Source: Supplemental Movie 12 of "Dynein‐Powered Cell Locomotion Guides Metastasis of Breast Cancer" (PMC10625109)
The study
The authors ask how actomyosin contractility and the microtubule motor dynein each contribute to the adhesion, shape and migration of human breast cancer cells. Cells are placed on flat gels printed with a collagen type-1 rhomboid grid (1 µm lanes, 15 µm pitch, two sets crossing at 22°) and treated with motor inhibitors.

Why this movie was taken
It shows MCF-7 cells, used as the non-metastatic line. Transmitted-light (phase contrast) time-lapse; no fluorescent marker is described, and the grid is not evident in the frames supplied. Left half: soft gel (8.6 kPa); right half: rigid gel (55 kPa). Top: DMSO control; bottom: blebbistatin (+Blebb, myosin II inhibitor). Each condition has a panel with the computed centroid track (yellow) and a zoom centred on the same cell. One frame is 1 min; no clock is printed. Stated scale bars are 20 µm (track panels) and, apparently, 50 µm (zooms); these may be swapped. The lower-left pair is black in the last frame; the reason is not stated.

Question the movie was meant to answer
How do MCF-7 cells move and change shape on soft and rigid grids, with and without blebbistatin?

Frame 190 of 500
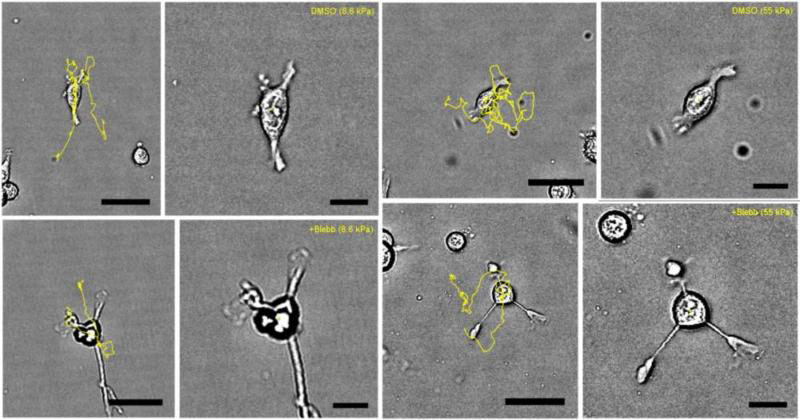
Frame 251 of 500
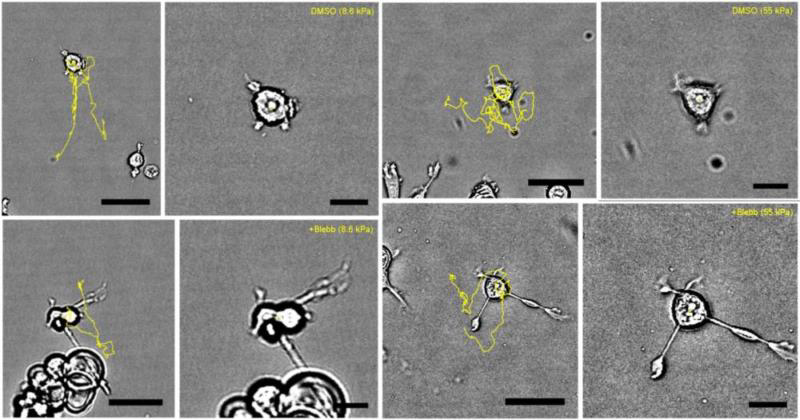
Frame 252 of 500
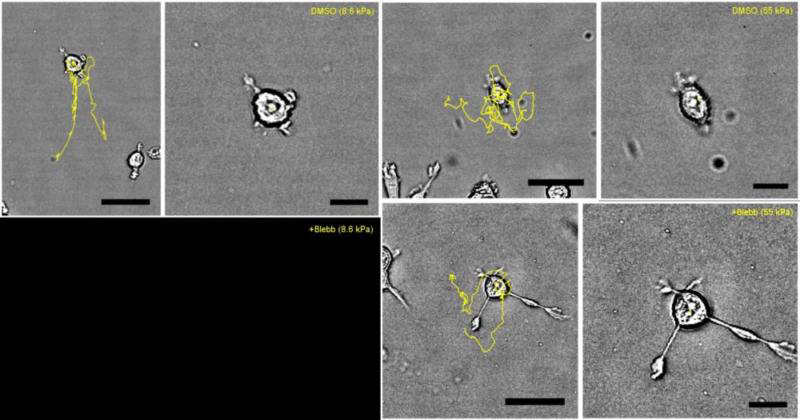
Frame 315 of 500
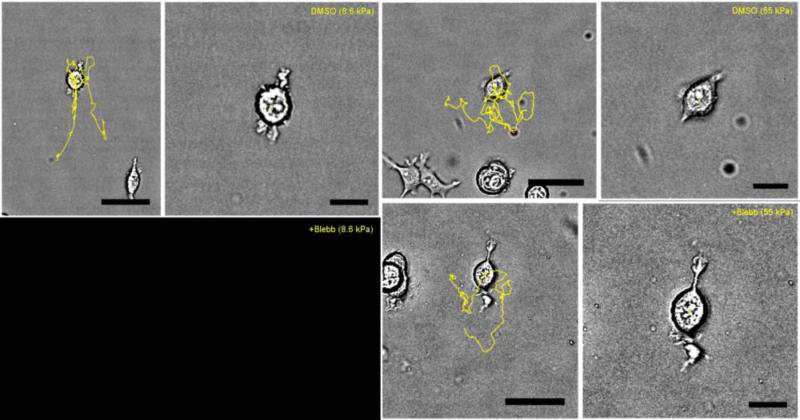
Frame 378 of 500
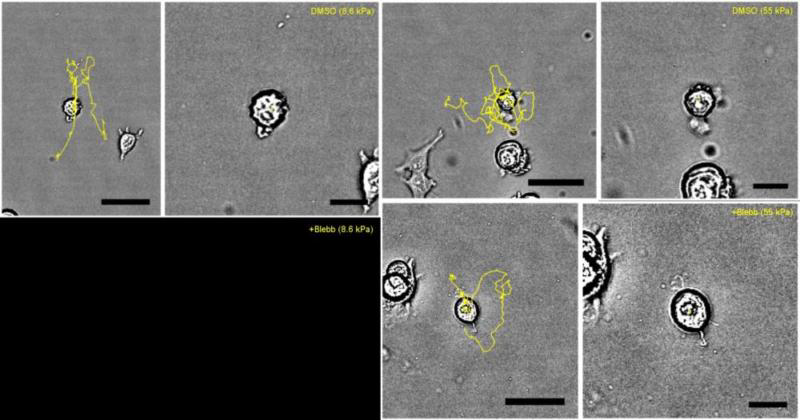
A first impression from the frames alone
Under blebbistatin a long arm is lost in two steps: sudden release, then slow withdrawal. Seen: the long arm is still present and straight at 271, and gone by 286 except for a changed flank. The earlier close reading put release at 281-282, with shortening from at least 50 to about 40 µm in one minute, then folding and absorption over several more minutes. Known: blebbistatin blocks the force cycle of myosin II, and stretched processes can recoil passively. Inference: the fast step is adhesion failure plus elastic recoil. A slack arm stores little elastic energy, so the slow step needs another pull. Candidates are membrane tension, dynein acting on microtubules, actin depolymerisation or residual myosin. Since the study contrasts myosin with dynein, the slow step is a direct place to separate them.

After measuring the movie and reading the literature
Released cell arm swings freely, then is absorbed
One breast cancer cell treated with a myosin blocker suddenly lost its grip at a long arm, which swung loose and was absorbed within about thirteen minutes, and other cells with and without the drug lost arms in a broadly similar way.

The deciding tests, release under controlled force with myosin and dynein readouts in three dimensions, cannot be run on these movies. What follows is kinematics from few events.

MCF-7 cells in blebbistatin extend long arms that the paper describes as adherent at their tips. The first reader saw one arm lost by sudden release and slow withdrawal, and inferred that the slow step needs another pull.

The release is real for this one arm. It is straight, reaching about 51-52 µm, through frame 281; one frame later it is off its line, thick, dark-haloed and at 36 µm reach. Both views agree, with no splice or stage jump and no visible contact.

The slow step is not clean. Projected path runs 40, 22, 27, 21 µm over 282-285; the arm swings, disappears against the body, reappears, and merges by about 294-295. A tilting arm gives no withdrawal rate. The defensible statement is release within one minute and absorption within about thirteen. The body shows at most a small shift in the release minute, but pad change and possible track smoothing make that measurement weak.

Of this cell's three arm losses, two include a free or buckled arm that is absorbed (282 and 355). The third collapses to a lump on the gel, against a general rule. In the controls viewed, two of two DMSO losses, one MDA-MB-231 tail and one MCF-7 arm, also snap or bend and are absorbed. So the sequence is not peculiar to blebbistatin. A blebbistatin MDA-MB-231 tail shortens without a floppy phase.

I ran one further test of the dynein idea. In Movie 5, with blebbistatin and dynarrestin, two of two isolated MDA-MB-231 arms come free, curl and still shorten over about ten minutes. With the paper's report that adding dynein block makes MCF-7 arms retract, this argues against dynein being required, although drug onset and degree of inhibition are unknown and the cell line differs. Residual myosin at 25 µM blebbistatin stays open.

I accept adhesion failure and recoil, with adhesion itself inferred. The need for a second motor is unsupported; passive reabsorption may be enough. The source paper mentions arm retraction but plots no such timing. Viscoelastic processes and passive low-myosin protrusions on grids are known, so this is a familiar kind of event, recorded here at one-minute steps.

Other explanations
Dynein required for the later withdrawal: 0.08. Against: the paper reports retraction when dynein is blocked on blebbistatin, and 2 of 2 Movie 5 arms shorten after release, though in MDA-MB-231, with drug onset unknown and no dynein readout. For: the paper infers dynein tension in MCF-7 arms.
Residual myosin II: 0.15. The paper used 25 µM blebbistatin; no contractility readout in this movie, so not excluded.
Actin depolymerisation with cortical or membrane tension: part of the favoured account; not separable.
Knock by a drifting cell: 0.03, no contact seen; a flow gust cannot be excluded.
Splice, stage or focus artefact: 0.02.
Apparent shortening by tilt: certainly part of 283-288, not of the final merging.

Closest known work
Nearest: PMC10625109 (source, opened): same cells; arm retraction and detachment when dynein is also blocked. Left as new: only the minute-by-minute course of single-arm release in blebbistatin alone.
PMC6244288 (opened by keyword): passive, fluid-like blebbistatin protrusions of carcinoma cells on collagen grids; no release kinetics in passages read.
PMC6275320 (opened by keyword): neurites as viscoelastic processes under actomyosin tension; there dynein is extensile.
PMC7265309 (opened by keyword): microtubule-RhoA-actomyosin retraction of competing protrusions in dendritic cells; contrasts, as it uses myosin.
PMC6414652 and PMC6863396 (openings only): matrix recoil after adhesion failure; membrane tension in rear retraction.

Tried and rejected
Not possible here: laser release, fast or 3D imaging, adhesion or myosin readout, MCF-7 with blebbistatin plus dynarrestin (no such movie identified in the list). Arm segmentation in a check merged arm with body; replaced in a check. Disc-score body tracking jumped about 20 px; discarded. Track centroids at 282-284 include the free arm; not used. Soft-gel blebbistatin cell keeps its long arm until its panel ends at 251: no test. Movie 5, group in a check: crowded, arms not separable. Searches found no paper on this; title/abstract word matching only.

